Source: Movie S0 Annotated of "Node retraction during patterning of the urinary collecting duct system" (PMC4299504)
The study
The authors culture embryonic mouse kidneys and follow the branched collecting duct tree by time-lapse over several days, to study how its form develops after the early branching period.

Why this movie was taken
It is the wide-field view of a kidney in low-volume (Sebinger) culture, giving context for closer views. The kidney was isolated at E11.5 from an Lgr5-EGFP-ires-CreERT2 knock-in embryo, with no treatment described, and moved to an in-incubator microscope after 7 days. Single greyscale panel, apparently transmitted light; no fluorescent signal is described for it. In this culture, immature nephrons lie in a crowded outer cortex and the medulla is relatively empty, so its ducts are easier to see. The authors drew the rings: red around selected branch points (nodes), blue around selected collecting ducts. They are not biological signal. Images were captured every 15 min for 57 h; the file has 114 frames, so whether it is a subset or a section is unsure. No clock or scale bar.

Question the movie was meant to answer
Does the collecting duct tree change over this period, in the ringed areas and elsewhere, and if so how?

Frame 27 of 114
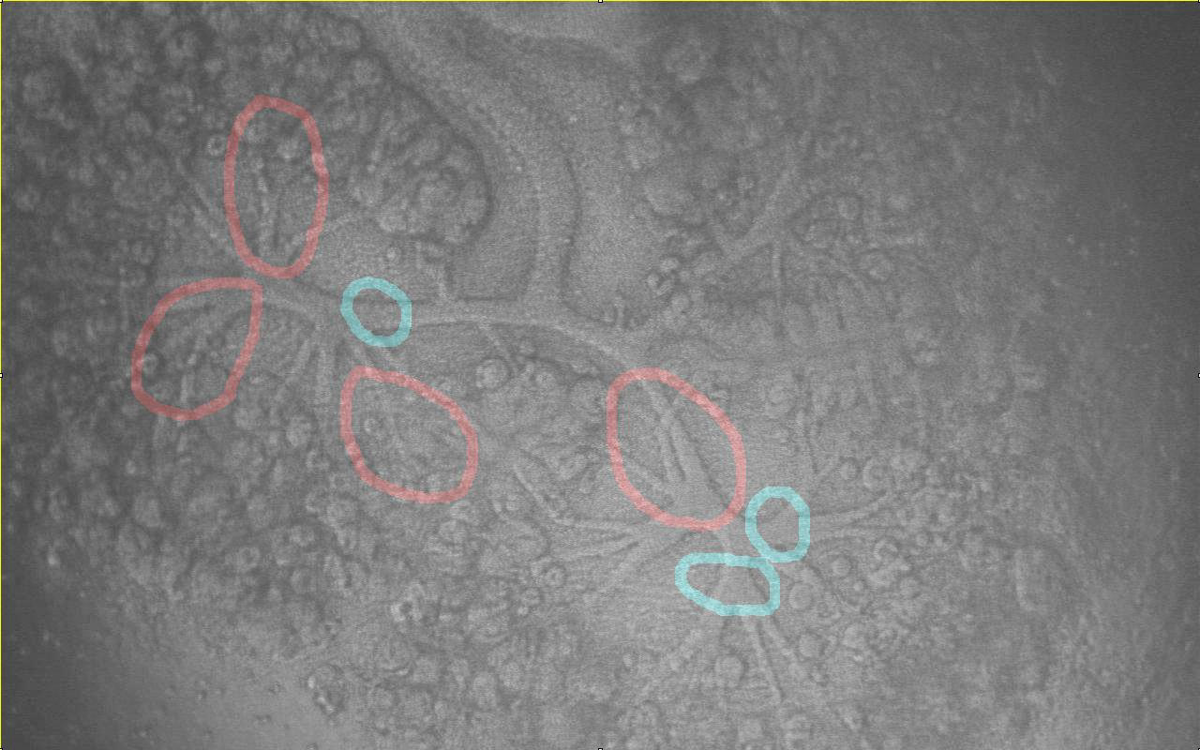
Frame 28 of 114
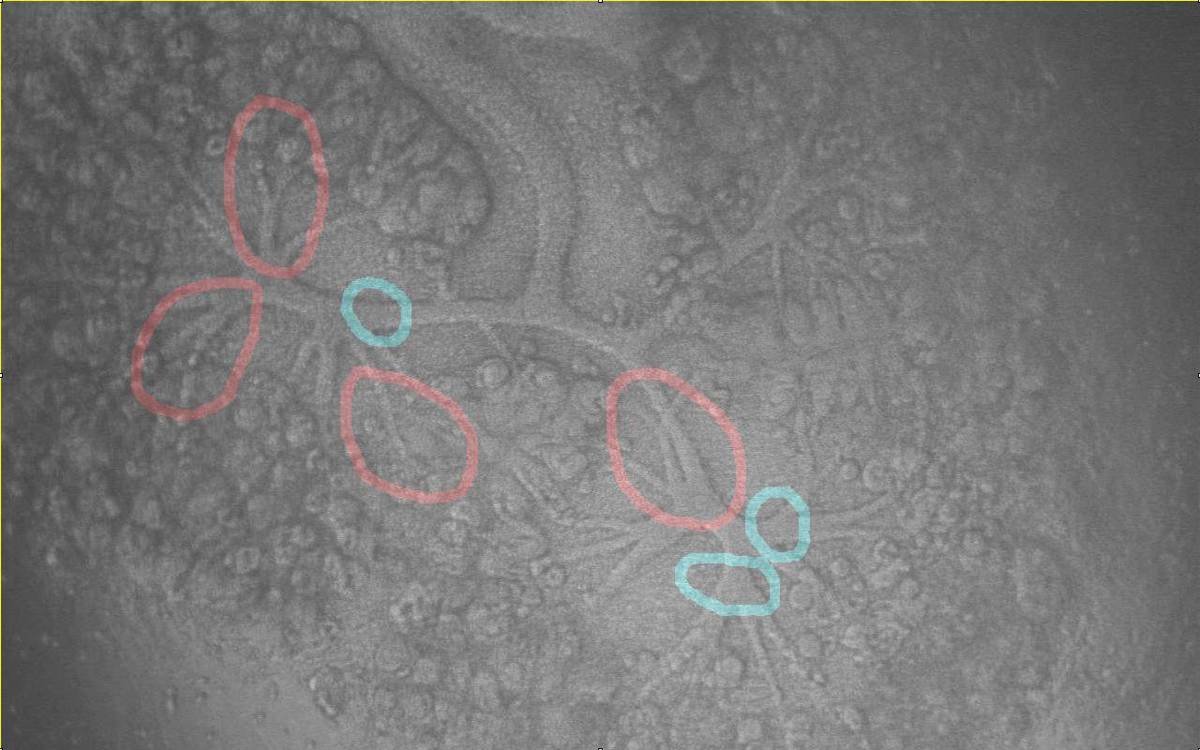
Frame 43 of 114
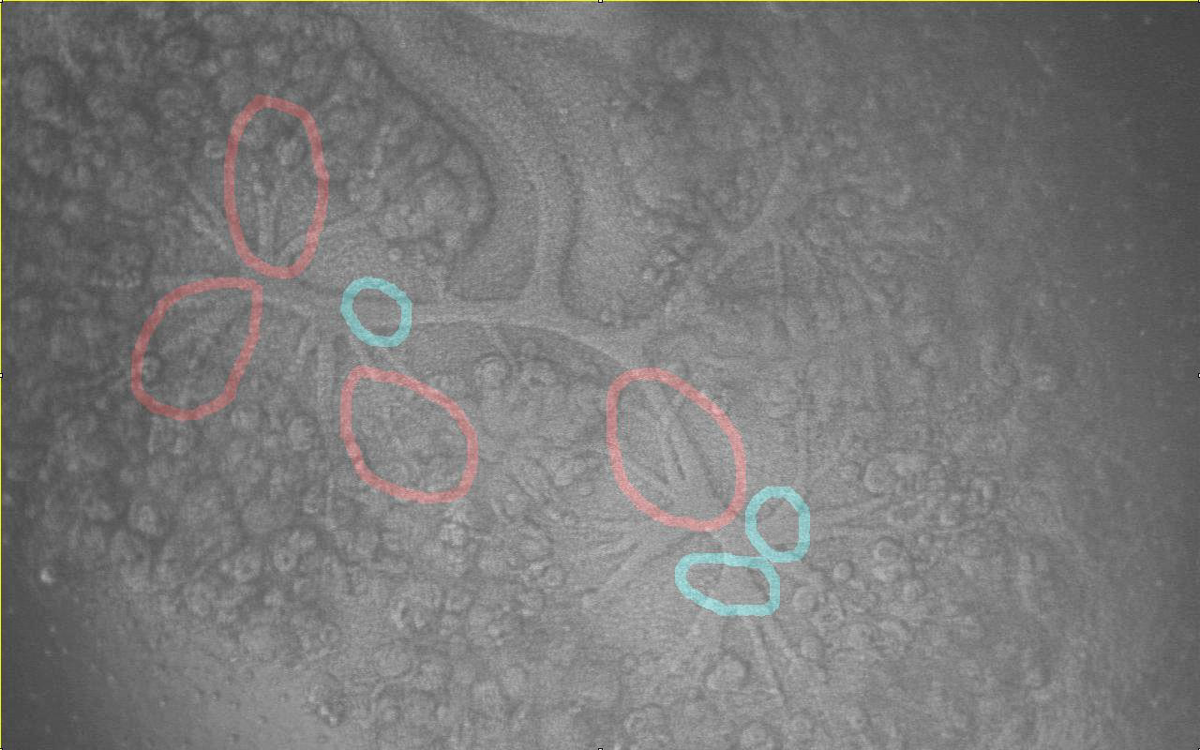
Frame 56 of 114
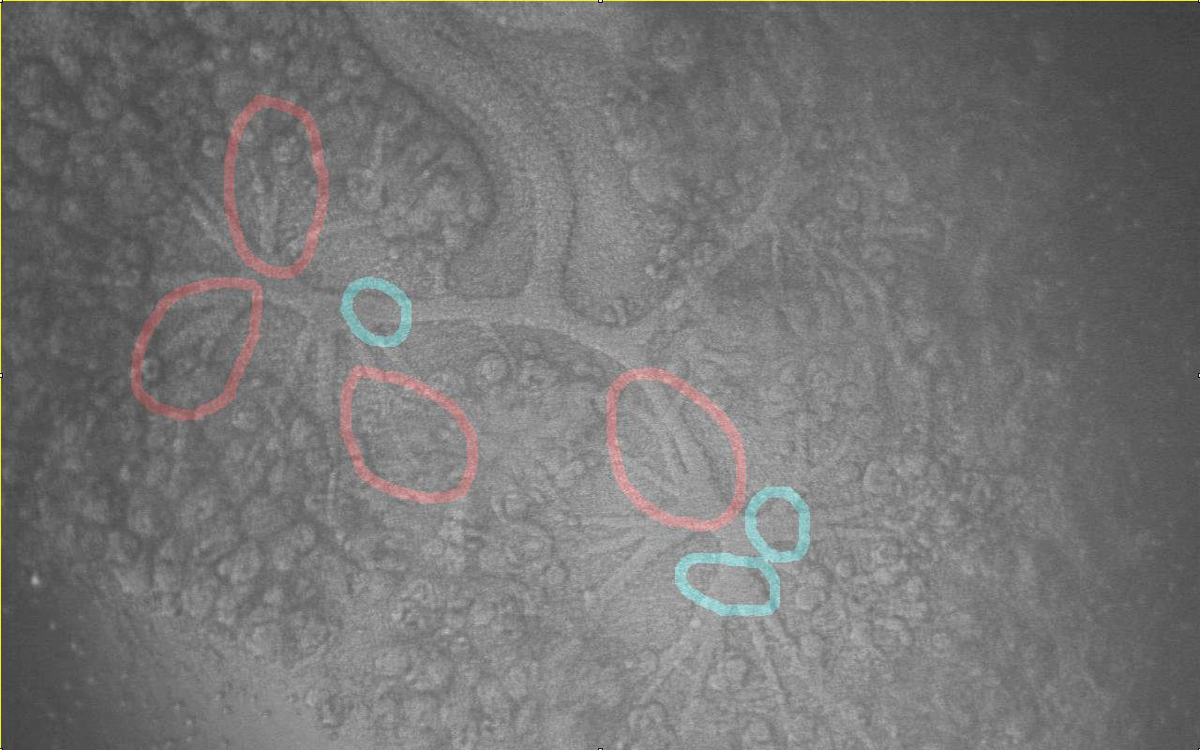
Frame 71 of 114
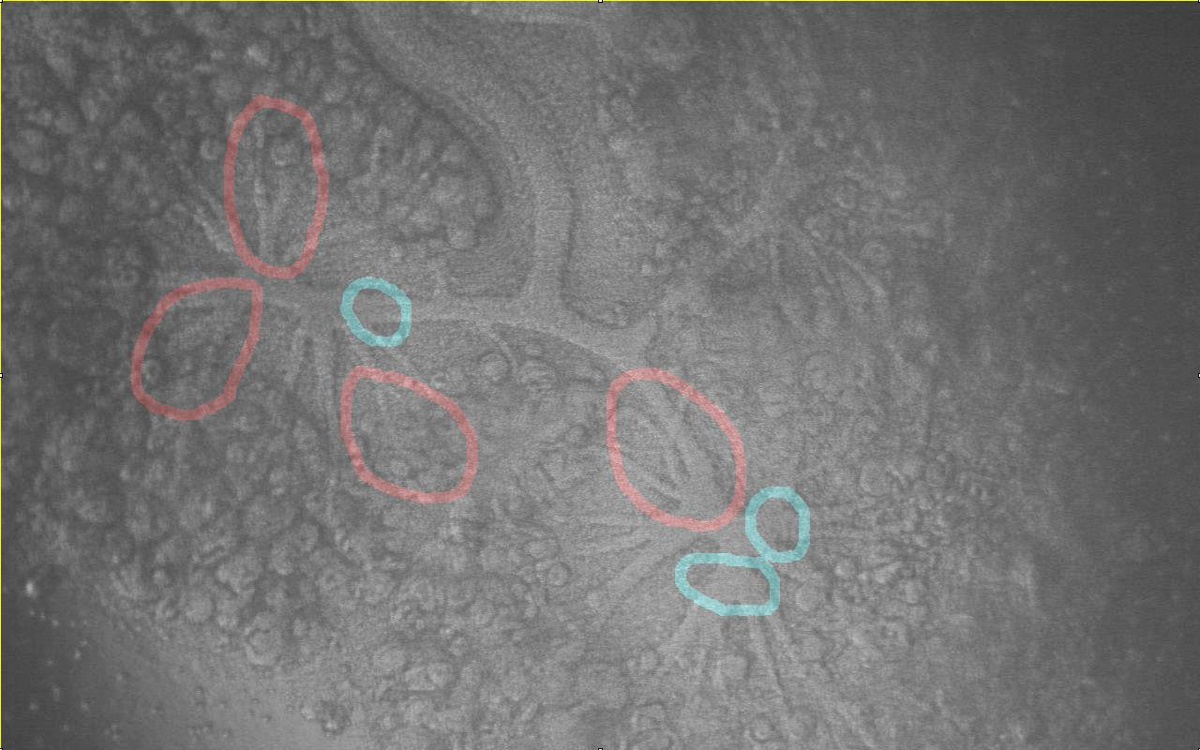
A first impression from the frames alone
Larger ducts gain girth without measurably lengthening. Seen: walls of the larger ducts move apart slowly, by roughly a third in the single-ringed arm and about 40% at the neck of the lower blue-ringed duct, while length between junctions hardly changes. Established knowledge: collecting ducts in vivo normally elongate and narrow through oriented division and convergent extension. Inference: these ducts may be in a widening-only state in which that elongation is absent or outweighed. Added cells, lumen fluid and local flattening are all possible.

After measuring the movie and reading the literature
Older kidney ducts widen but barely lengthen
In one cultured mouse kidney, three central collecting ducts became about 15 to 40 percent wider with no length change larger than the measuring error of about 10 percent, a widening that the authors already report.

Three central ducts of this one cultured kidney widen, while their length changes by no more than my error of about 10%. Whether they gain true girth is untested: the movie has no cross-section, cell count or lumen label, and real refocusing cannot be tried.

I measured the ring-free copy, Movie S0. Seven of seven transects on three of three ducts widened: the left arm by 16% beside its blue ring and 37% beside the T-junction, the far arm by 23-40%, the lower neck by 27-34%. The first reader's 'third' and '40%' are therefore upper-end figures. The ureter claim fails: one of four levels, the base, widened by over 10%; the shaft mostly drifts sideways.

Some results weaken the picture. A daughter duct widened by 17%, as much as the left arm beside its ring, so the effect is not cleanly confined to large ducts. An earlier tracker found no change at two left-arm transects where one wall fades. The neck peaked and fell back at one level.

Loss of focus is a fair worry because the picture softens late. Blurring an early frame never raised the width, an imposed 30% stretch was recovered, and a clean thin tubule changed by only 5%.

Tracked landmarks gave length ratios of 0.96-1.01 for the left arm, 1.01-1.06 for the far arm, and 0.95 and 1.09 for the neck's flanks; cyst pairs gave 1.06 and 0.91. 'No lengthening' means only none above about 10%.

The paper already reports the widening. Its text says basal branches become broader as nodes retract, Fig. 3 shows it with width bars, and the blue rings mark it. Fig. 1 plots internodes of this kidney that shorten over the same 1.2 days. By arithmetic, 114 frames at 15 min make 28.5 h, matching 1.2 days rather than 57 h.

The pattern did not repeat in the one other kidney. In Movie S5 the ureter widened at three of three levels, while the main branch that lengthens in Fig. 5 narrowed at two of three transects (41 to 33.5 px at the cleanest).

A widening-only state cannot be tested here. Flattening is a real rival, since the culture method's paper proposes that surface tension presses kidneys flat; growth, lumen filling and absorbed stalks also remain inseparable (inference). Vangl2 mutants dilate through defective convergent extension, but nothing links that to these untreated ducts.

Verdict: real widening, already in the source paper. What is left is one unplotted detail, arm length against width, in one kidney.

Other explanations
1. Flattening, which would make a duct look wider with no added perimeter. FOR: the paper on this culture method proposes that surface tension flattens these kidneys; a daughter duct widens too (x1.17). AGAINST: the ureter shaft (3 of 4 levels) and the clean thin tubule do not widen, and cyst pairs do not spread together. The needed test, a cross-section, cannot be run. Likelihood of being the main cause 0.28.
2. Growth or lumen filling. FOR: mostly smooth, regional widening. AGAINST: nothing specific; no lumen or cell label, so untested. Likelihood 0.27.
3. Failed convergent extension or unoriented division (the first reader's idea). FOR: width up, length not measurably up; Vangl2 loss dilates embryonic tubules. AGAINST: untreated kidney with no such defect described; daughters of retracting nodes lengthen by the authors' skeletons, which I did not remeasure; an S5 main branch lengthens without widening. Cell tests cannot be run. Likelihood 0.07.
4. Focus or contrast change. FOR: the image softens late and real defocus is untested. AGAINST: blur lowers rather than raises width, and both walls separate gradually. Likelihood of explaining most of it 0.03.

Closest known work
PMC4299504 (source, opened; nearest): same movie, same girth expansion. All that is left over is the length of the T-junction arms against their width, and the unchanged ureter shaft, in 1 kidney.
PMC2866658 (opened by passages): the low-volume culture method; proposes flattening by surface tension; no duct widths in the passages read.
PMC7089571 (opened by passages): Vangl2 loss dilates embryonic collecting ducts through defective convergent extension and apical constriction; fixed mutant sections, not normal live ducts.
PMC4606730 (opened by passages): ureteric branch length and diameter by generation in fixed embryonic kidneys, compared by sex and side; no live change of one duct.
PMC6637448, PMC5126096, PMC4695853: seen in searches only, not opened.
Potter 1972, only as cited in the source: girth expansion of early tubules to make pelvis and calyces.

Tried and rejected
Single-edge tracking of the left arm lost the fading upper wall (x0.99 at two transects) and was replaced by tilted two-wall fits. Early ureter tracking gave x1.38 at y250; the refit gave x1.12 at y265 and x1.03 at y235. S5 main-branch widths before frame 160 were rejected because nephrons overlap; the upper S5 transect jumps (47.5, 29, 47.5 px) and was not used, and the last ureter point at x700 (115 px) is a merged profile. One thin-tubule control was too noisy. Microns were not used because image scales could not be tied to this file.

